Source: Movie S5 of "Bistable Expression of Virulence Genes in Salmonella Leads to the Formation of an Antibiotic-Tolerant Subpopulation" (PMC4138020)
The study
The authors follow single bacteria in microfluidic channels by time-lapse microscopy and ask how virulence gene expression and growth rate relate to a cell's fate under antibiotics.

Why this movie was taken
It tests the effect of making an unneeded protein, without virulence gene expression. The cells are a ΔhilD mutant (lacking a positive regulator of the ttss-1 virulence system) in a flagella-mutant background, carrying a plasmid from which IPTG induces LacZ, a protein of no use in these conditions. Medium, printed top left: LB, spent LB (filtered used medium) + 1 mM IPTG, the same + 0.05 µg/ml ciprofloxacin, then LB. The view shows six narrow channels, closed at the bottom; medium flows through a main trench at the open end. The two frames seen are grey, apparently phase contrast, with no fluorescence colour; no marker is described for this movie. One frame every 5 min; printed clock (hh:mm:ss) from 00:00:00 to 22:20:00. Scale bar 4 µm.

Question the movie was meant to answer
How do cells induced to make LacZ grow, and what happens to individual cells during and after ciprofloxacin?

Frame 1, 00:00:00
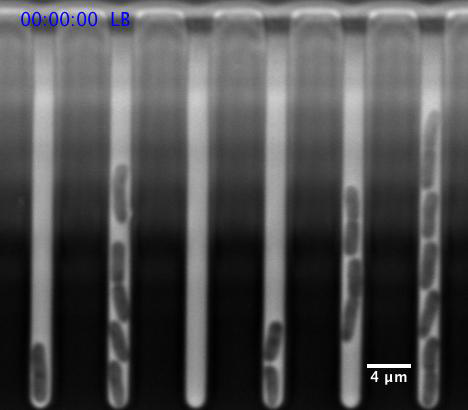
Each *Salmonella* in these blind channels grows by elongating along its axis and dividing at mid-cell. Descendants stack in single file, and in such devices growth pushes the cells nearest the opening out into the trench, while nutrients and drugs diffuse in. *Salmonella* *hilD* mutants form only fast-growing cells without ttss-1 [PMC3145796], so the virulence growth cost should be absent here. IPTG will instead make them spend ribosomes, amino acids and energy on useless LacZ. The experiment asks whether that burden alone slows growth, and whether growth rate affects fate under ciprofloxacin. This drug traps gyrase and topoisomerase IV on cut DNA; in related enteric bacteria the breaks trigger the SOS response, which blocks division and produces filaments.

For now the cells are in plain LB, without inducer or drug, and look healthy and in cycle. They are intact, phase-dark rods, mostly about 3–5 µm long, with a few of 5–6 µm near division and no filaments or pale, lysed ghosts. Paired cells joined end to end, and a faint mid-cell boundary in the deepest cell of the fullest channel, suggest recent or ongoing division. Occupancy runs from an empty channel to a long file, probably reflecting uneven loading, so there is room to grow before crowding. One frame cannot give growth rates; these cells are the baseline.

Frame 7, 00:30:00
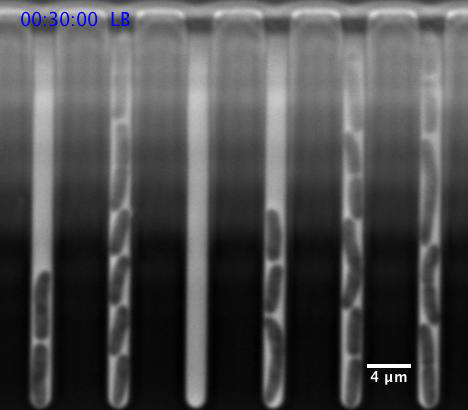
In plain LB the cells are in rapid, unburdened growth. The isolated lineage at one blind end goes from one rod of about 5.6 µm to two daughters totalling about 12 µm, and a nearby pair also slightly more than doubles its combined length, so mass doubles roughly every 25–30 min. The mid-cell boundary noted earlier was indeed a division site: that cell split within about 5 min, and the deepest cell there has a new boundary now, a similar cycle time.

Division is less regular than elongation. In the pair, the outer sister divided by about 20 min, while the inner one remains a single curved rod of about 8 µm, and another cell exceeds 9 µm. With no drug present, these probably reflect late division rather than SOS arrest.

Growth has pushed the fullest files to the opening, and some outer cells have been lost to the trench. The pale cells there are probably affected by trench glare, not lysing.

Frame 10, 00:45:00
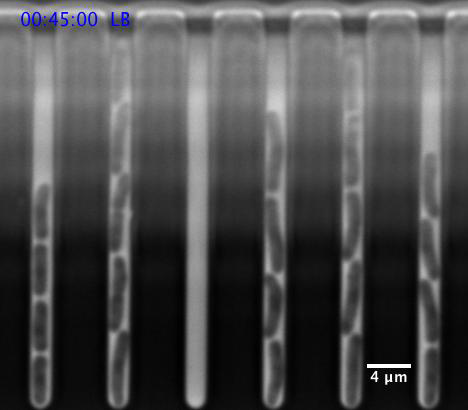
In plain LB the cells are still adding mass quickly, and division is catching up with the long ones. The isolated lineage at one blind end grows from about 12 to 19 µm of total cell length, a doubling time of roughly 23–25 min, at or slightly below the earlier estimate. Its two sisters both divide within the same 5 min window, by 00:40, into four rods of about 4.5–5 µm, so they are still nearly in step.

The curved, late-dividing rod noted earlier splits by 00:35, as does a bent cell of about 8 µm in another file. This supports delayed septation within a normal cycle rather than arrest. Its outer relatives are now about 7 µm and probably close to dividing.

The rod over 9 µm is carried outward and lost to the trench by 00:45, so its fate is unknown. Growth of the four cells behind it probably pushed it out. No cell beside it looks damaged.

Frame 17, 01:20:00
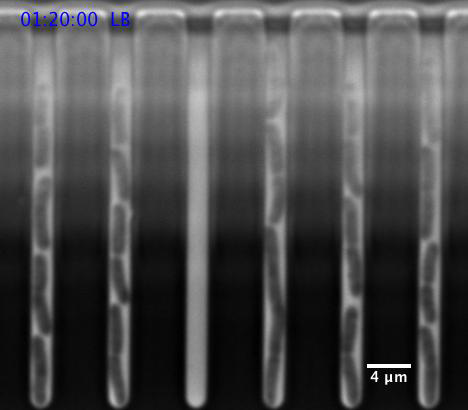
In plain LB the population stays in fast, steady exponential growth, now limited by channel space rather than nutrients. The isolated lineage fills its channel by about 01:00, so from here each file sheds its outer cells and only the deep cells stay traceable.

In two files the deepest cell divides by about 00:55, and its inner daughter divides again by 01:20, giving a cycle of about 25 min that matches the doubling time. Sisters have drifted apart: in another file the outer one has divided, while the inner, about 7 µm long, has not.

One deep cell uncouples division from growth. It stretches from about 6 to 16 µm without any clear earlier division, still doubling every 24 min or so, and only now shows a faint boundary about 5 µm from its inner pole. Its biosynthesis is evidently intact while septation lags. A spontaneous SOS episode or a missed division are both possible; ciprofloxacin cannot be the cause, and this filament belongs to the pre-drug baseline.

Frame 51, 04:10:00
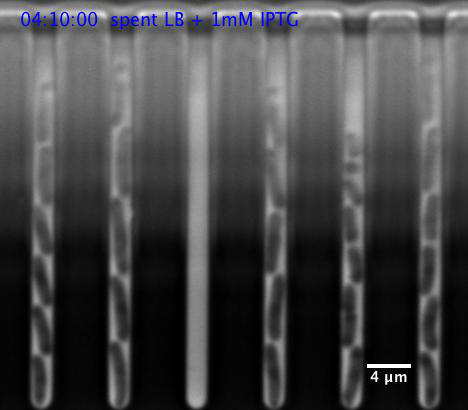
The cells have gone from fast growth to near arrest after the change to spent LB plus IPTG. In LB, the filament noted earlier cuts off its inner 5 µm end by 01:25. This piece resumes a normal cycle, dividing by 01:50 and again by 02:15, so delayed septation is survivable. The outer part, about 14 µm, keeps extending without a visible septum until it is pushed out.

The new medium is in by 02:40, and from 02:45 the deep cells hardly change for 85 minutes: several stay at about 4.4–5.7 µm and others gain perhaps 10%, when LB growth would have given more than three doublings. The files therefore largely stop moving outward.

Division outlasts growth in one file, where a roughly 6 µm cell becomes two daughters of about 3.4 µm and its inner neighbour shows a faint mid-cell boundary. These cells are probably finishing cycles begun earlier, a reductive division typical of nutrient downshift.

In four companion movies, cells in spent LB without IPTG also stop abruptly, but mostly resume after about 15–60 min. The medium shift alone can therefore cause the stop; its greater length here probably reflects LacZ production, though strain or medium batch could contribute. The deep cells remain intact; irregular short bodies near one opening are ambiguous.

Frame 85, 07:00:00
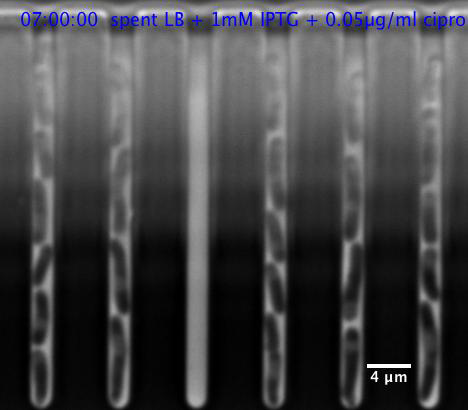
The cells have adapted to spent LB plus IPTG, so the arrest noted earlier was largely a lag. Between about 04:40 and 05:35 the deepest cells of four files divide, and their daughters keep elongating. Before the drug, traced cells double in roughly 1.1–2.4 h, against 25 min in LB. In companion movies, most files in spent LB without IPTG double in about 35–60 min, so LacZ probably adds a real cost, although strain or batch differences remain possible.

The cytoplasm also becomes uneven before ciprofloxacin: dense ends and paler zones appear in most deep cells by 05:35. Cells without IPTG in the companion movies stay more even, so LacZ accumulation is a plausible cause.

Ciprofloxacin arrives after 05:35, and biosynthesis visibly continues: one deep cell grows from about 5.1 to 8.2 µm by 07:00, and another, undivided since 04:10, reaches nearly 10 µm. Septation becomes rarer but is not abolished, since a cell of about 9 µm divides unequally after 06:30. Drug-trapped gyrase and SOS are probably beginning to block division, though with such slow cycles some cells may simply not be due.

Pale zones sharpen near a pole in two neighbouring cells, with no step when the drug arrives. Outlines stay intact; no traced deep cell has lysed.

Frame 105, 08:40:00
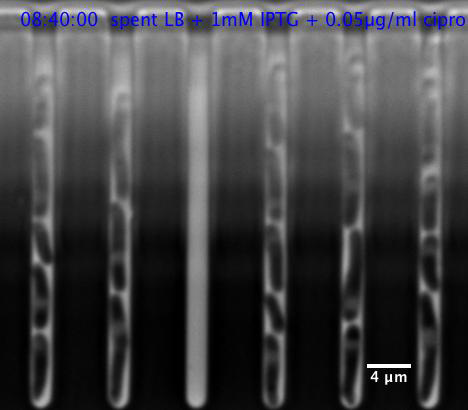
Ciprofloxacin-treated cells are still making mass, but ever more slowly, and division has nearly stopped. Over these 100 minutes the traced deep cells lengthen by only about 5–30%, for example 5.1 to 6.5 µm and 8.3 to 10.3 µm, so doubling would now take roughly 4.5 h or far longer. One file gains almost all its length before about 07:50, then stalls; a neighbouring file keeps growing, so the slowdown differs between lineages.

The only clear division among the deep cells comes by 07:15, when an 8.5 µm cell splits unequally. No cell over 10 µm shows a clear septum, which fits SOS-type division block, though slow growth also makes divisions rarer.

The pale zones, which began before the drug, still interrupt the dark cytoplasm of most deep cells and stand out most in two files. Gyrase poisoning is therefore not needed to explain them, and cells given the same dose without IPTG in companion movies lack comparable dense caps. Dense, LacZ-rich cytoplasm excluded from the nucleoid is my best guess; drug-driven nucleoid compaction could add to it. Outlines stay intact, so this is inhibition rather than visible lysis.

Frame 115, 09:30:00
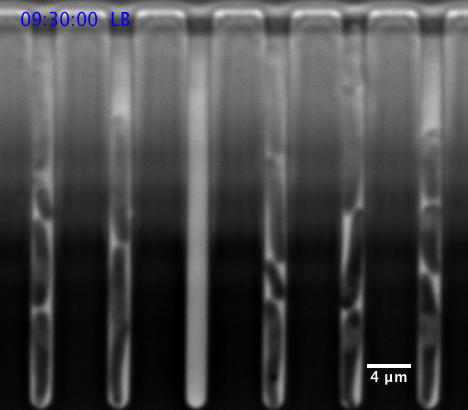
Most deep cells restart mass growth soon after LB replaces the drug and inducer at about 08:45, so ciprofloxacin had left their biosynthesis intact. The deepest cells of three files lengthen by 30–45% (6.7 to 8.7, 6.6 to 9.5 and 10.2 to 14.5 µm), one of them only after a lag of about 15 minutes. In the two fastest, doubling now takes roughly 75–80 min, still far slower than before treatment.

Recovery is uneven: the deepest cells of two other files gain only 15–20%, and a 3.6 µm cell wedged between growing neighbours does not grow.

No deep cell clearly divides, so growing cells become filaments. Fresh nutrients can restore synthesis quickly, but unrepaired breaks probably keep SOS inhibition of septation active; growth does not yet mean survival.

In several elongating cells the pale zones fade into more even cytoplasm, so much of the unevenness is reversible. This does not exclude LacZ clusters: in *E. coli*, loose polar clusters of an overproduced protein dissolve within minutes in fresh LB, whereas mature inclusion bodies persist [PMC2957392]. A compact dark granule does stay near the blind pole of two elongating cells. One slower cell keeps a broad pale middle.

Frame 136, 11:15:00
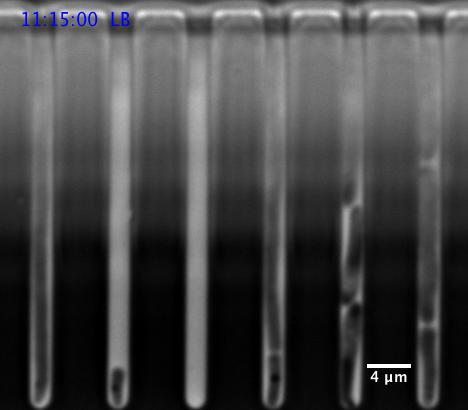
The survivors are back in rapid growth, and division is returning unevenly. Three deep cells become filaments, doubling about every 40–55 min: one extends from 8.8 to about 25 µm by 10:40 and reaches the channel mouth without a clear septum. Septation is therefore still lagging, probably under SOS control; *E. coli* persisters also filament and induce SOS after fluoroquinolone removal [PMC6414640].

Two filaments pinch off a short cell at the blind pole, by 10:20 and 11:00. The first, about 3.5 µm, hardly grows in 55 min while its sister keeps extending; it may lack an intact chromosome. Both short cells inherit the compact dark granule that sat at the filament's inner end, so aggregated protein is shed with them. The first one's long sister disappears by 11:15, probably swept out by flow, though lysis cannot be excluded.

One earlier slow starter recovers best: it divides by 10:05, and its deep daughter divides nearly equally (about 7 and 8 µm) by 11:00. Outer cells there elongate quickly, but the deepest (about 7 µm) barely does, so near-equal sisters already behave differently.

The other slow file stops altogether. Its cells stay patchy and unmoving, so they are arrested or dead. The wedged 3.6 µm cell is pushed out without having grown.

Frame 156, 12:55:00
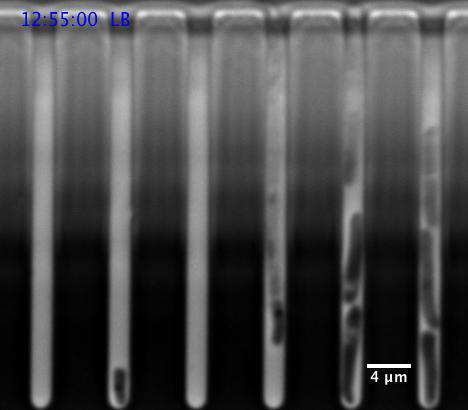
Fates are now diverging: regained growth ends in death or loss for most filaments, while one lineage fully recovers. One long filament fades between about 11:30 and 12:05 to a pale remnant with dark granules, so it has probably lysed. Unrepaired breaks and SOS-induced prophage are both possible causes. Its short pole daughter does not grow but drifts outward, probably dragged by the remnant since nothing grows behind it. Another filament vanishes by 11:30; flow may have swept it out, but lysis cannot be excluded.

The recovering file now doubles its mass in about 25 min, as before treatment, and septation has caught up: a cell reaching about 17 µm by 11:50 yields mostly 4–6 µm progeny by 12:20. Its deepest cell remains near 7 µm, so close relatives differ in fate, perhaps through unequal chromosome damage.

The other 3.6 µm pole cell stays arrested. In the stalled file, the deepest cell becomes more evenly dark without clear growth, so it may still be intact.

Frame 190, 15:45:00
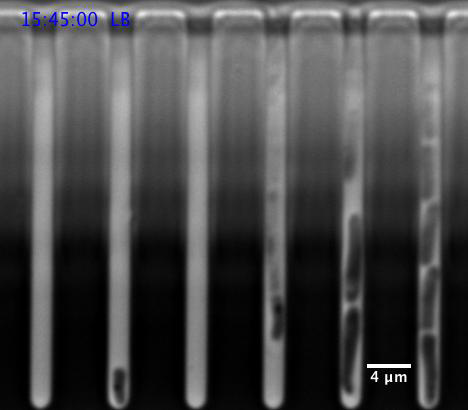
One lineage is regenerating the population while the other cells left in these channels stay arrested or dead, seven hours after ciprofloxacin was removed. In the recovered file, the second cell from the blind end divides by 13:25, and its innermost descendants divide again by 14:50 and by 15:45. They cycle between roughly 5 and 9 µm and refill the channel to its mouth, so growth and septation remain coupled. DNA repair and loss of SOS inhibition probably underlie this. Behind them, the deepest relative stays near 6.4 µm, making a mere lag unlikely.

In the stalled file, the deepest cell loses its pale gap between 13:25 and 13:50 while shortening from about 9 to 8 µm and pulling back from the blind end. It then does not grow for two hours. Turgor loss after envelope damage is my best guess, so its even darkness, noted earlier, is poor evidence of recovery.

The two short pole daughters do not grow either, and the lysed filament's remnant persists.

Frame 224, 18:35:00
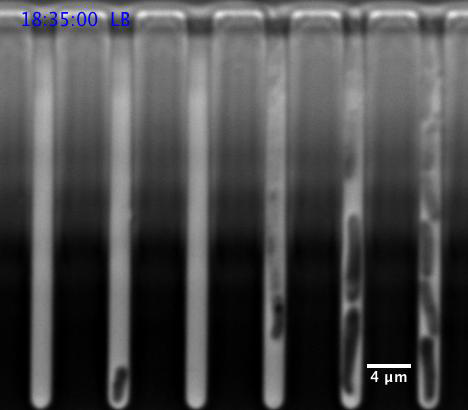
The recovered lineage keeps cycling while every other cell in view remains inert, almost ten hours after ciprofloxacin was removed. Next to the arrested deepest cell, its innermost descendant reaches about 8 µm at 16:40, is about 5 µm at 17:10, reaches 8 µm again at 18:05 and is about 5 µm at 18:35. At least two divisions therefore follow near-normal elongation, with no return of filaments, so SOS inhibition is probably relieved and chromosome damage repaired or diluted.

Growth is not flawless. From about 16:00 the innermost cell's inner pole turns dark and oblique, and by 17:05 a dark side bulge spans to the opposite wall. Continued growth carries it outward; an outer daughter takes it at a division by 17:50, and it leaves the deep region by about 18:20. A misshapen or branching pole is my best guess, but attached debris is possible; either way, the lineage sheds it without pausing.

The deepest cell stays near 6 µm while its growing neighbour wedges alongside it. Because the two share medium and confinement, its arrest is probably internal, such as irreparable chromosome damage.

The cell pair in the stalled file, the short pole daughter and the lysed remnant do not grow. The pole daughter only tilts, which is passive motion in this flagella mutant. Such prolonged arrest favours death over lag, but nothing here tests viability.

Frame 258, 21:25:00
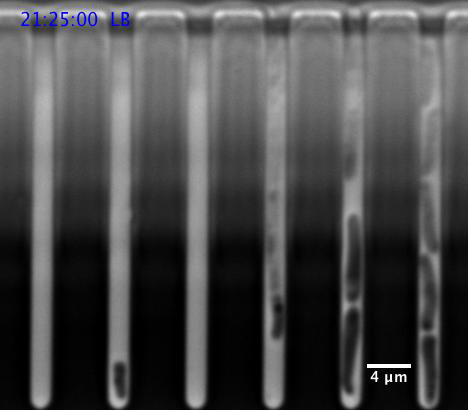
The recovered lineage is still proliferating more than 12 hours after ciprofloxacin was removed, while every other cell in view stays arrested or dead. Beside the arrested deepest cell, its innermost descendant reaches about 7.3 µm at 20:00 and divides by 20:05; its innermost daughters divide again by about 20:20, 20:50 and 21:15. Intervals of 15–30 min are those of unhindered LB growth. The file stays composed of rods of ordinary length, so septation still keeps pace with growth.

From about 20:10, the growing cell has a dark spot at its inner pole, and the inner daughter keeps it at each division. Aggregated protein collecting at an old pole, as in *E. coli* [PMC3636022], is possible, but so is debris trapped against the neighbour. Its first appearance comes more than 11 hours after IPTG was removed, so freshly made LacZ is an unlikely source.

The deepest cell remains near 6 µm, the stalled pair about 8 µm each, and the short pole daughters unchanged; one merely shifts passively. Without growth in fresh LB for so long, a simple lag is increasingly unlikely.

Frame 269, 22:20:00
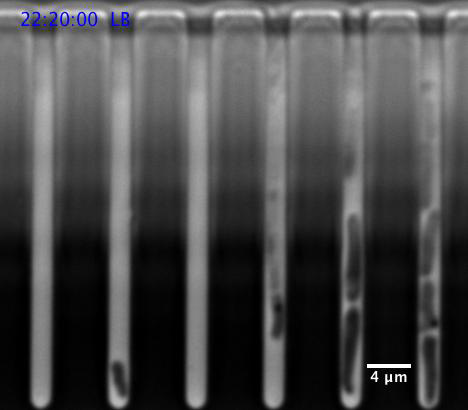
The recovered lineage is growing and dividing at full LB speed some 13.5 hours after ciprofloxacin was removed. Next to the arrested deepest cell, the innermost growing cell lengthens from about 6.8 to 9.4 µm by 21:35. It divides by 21:45, and its inner descendants divide again by 22:00 and by 22:20. Mass doubling takes roughly 20–25 min, much as before treatment, so neither damage nor past LacZ burden leaves a measurable growth cost here. Outer cells are lost by 22:10, yet growth from within keeps replenishing the file.

The dark spot stays at the inner pole through all three divisions, as through earlier ones, favouring an old-pole aggregate, although trapped debris remains possible. It evidently does not stop cycling.

The deepest cell (about 6 µm), stalled pair and pole daughters still do not grow. Slow initial regrowth preceded both recovery and permanent arrest, so it alone did not determine fate. Companion movies without IPTG suggest that LacZ slowed growth before the drug, but with so few lineages its contribution to survival remains unresolved.

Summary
*Salmonella* in these channels grow by elongating and dividing, and push outer relatives into the trench. In LB, mass doubles every 23–30 min (00:00–01:20), usually with division in step. Spent LB plus IPTG, present by 02:40, nearly stops growth until about 04:10. The cells then adapt, doubling in about 1.1–2.4 h, while their cytoplasm becomes uneven.

Ciprofloxacin, from just after 05:35 to about 08:45, does not stop biosynthesis at once. Cells lengthen ever more slowly and rarely divide, probably because gyrase poisoning and SOS block septation. Pale zones persist but began before the drug.

In fresh LB most deep cells resume growth by 09:30, but septation lags and three become filaments by 11:15. One probably lyses by 12:05, and two others leave view. Two short cells pinched from filament poles, and a stalled pair, never proliferate. One lineage divides by 10:05, doubles in about 25 min by 12:55, and still divides at 22:20, while its deepest member stays arrested.

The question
The movie answers the descriptive question clearly, but the causal one only partly. Cells in inducing medium stall, then grow several-fold slower than in LB (04:10, 07:00). Under ciprofloxacin they slow further and nearly stop dividing (08:40). Afterwards most resume growth (09:30), but only one of five occupied channels retains a proliferating lineage (15:45, 22:20); the others show arrest, probable lysis or loss from view. So survival occurs without HilD-driven virulence expression. In companion movies, spent LB without IPTG also causes a stall, but mostly of 15–60 min rather than 85 min or more, and most files then double in about 35–60 min. LacZ therefore probably slows growth beyond the medium change, although strain and batch may differ and LacZ is not measured. The recovered file was among the slowest growers before the drug, but few lineages and washed-out cells prevent survival rates or a growth–fate link.

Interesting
First, filaments pinch off short pole cells (10:20, 11:00) that barely grow afterwards, each carrying a compact dark granule from the filament's old pole. They may lack an intact chromosome, have inherited unrepaired breaks, or carry aggregated protein. I am confident of the arrest, unsure of the cause. A nucleoid label with a DNA-break reporter such as Gam-GFP, plus labelled IbpA, would test this.

Second, dense caps and pale zones appear in the cytoplasm by 05:35, after IPTG but before ciprofloxacin, and fade in several elongating cells in fresh LB. Cells without IPTG in companion movies lack them, so LacZ accumulation is my best guess, with moderate confidence; a fluorescent LacZ fusion with a nucleoid label would test it.

Third, the deepest cell of the recovered lineage stays at 6–7 µm from about 11:00 to 22:20, beside relatives that double in 20–25 min. Shared medium makes an internal cause likely, such as unequal inheritance of damage; death and deep dormancy look alike here. An SOS reporter and a chromosome label through that division, then membrane-potential and permeability dyes, could separate them. The growing lineage itself gains a dark inner-pole spot by 20:10 and keeps it through about six divisions without slowing; an old-pole aggregate is plausible, trapped debris possible.

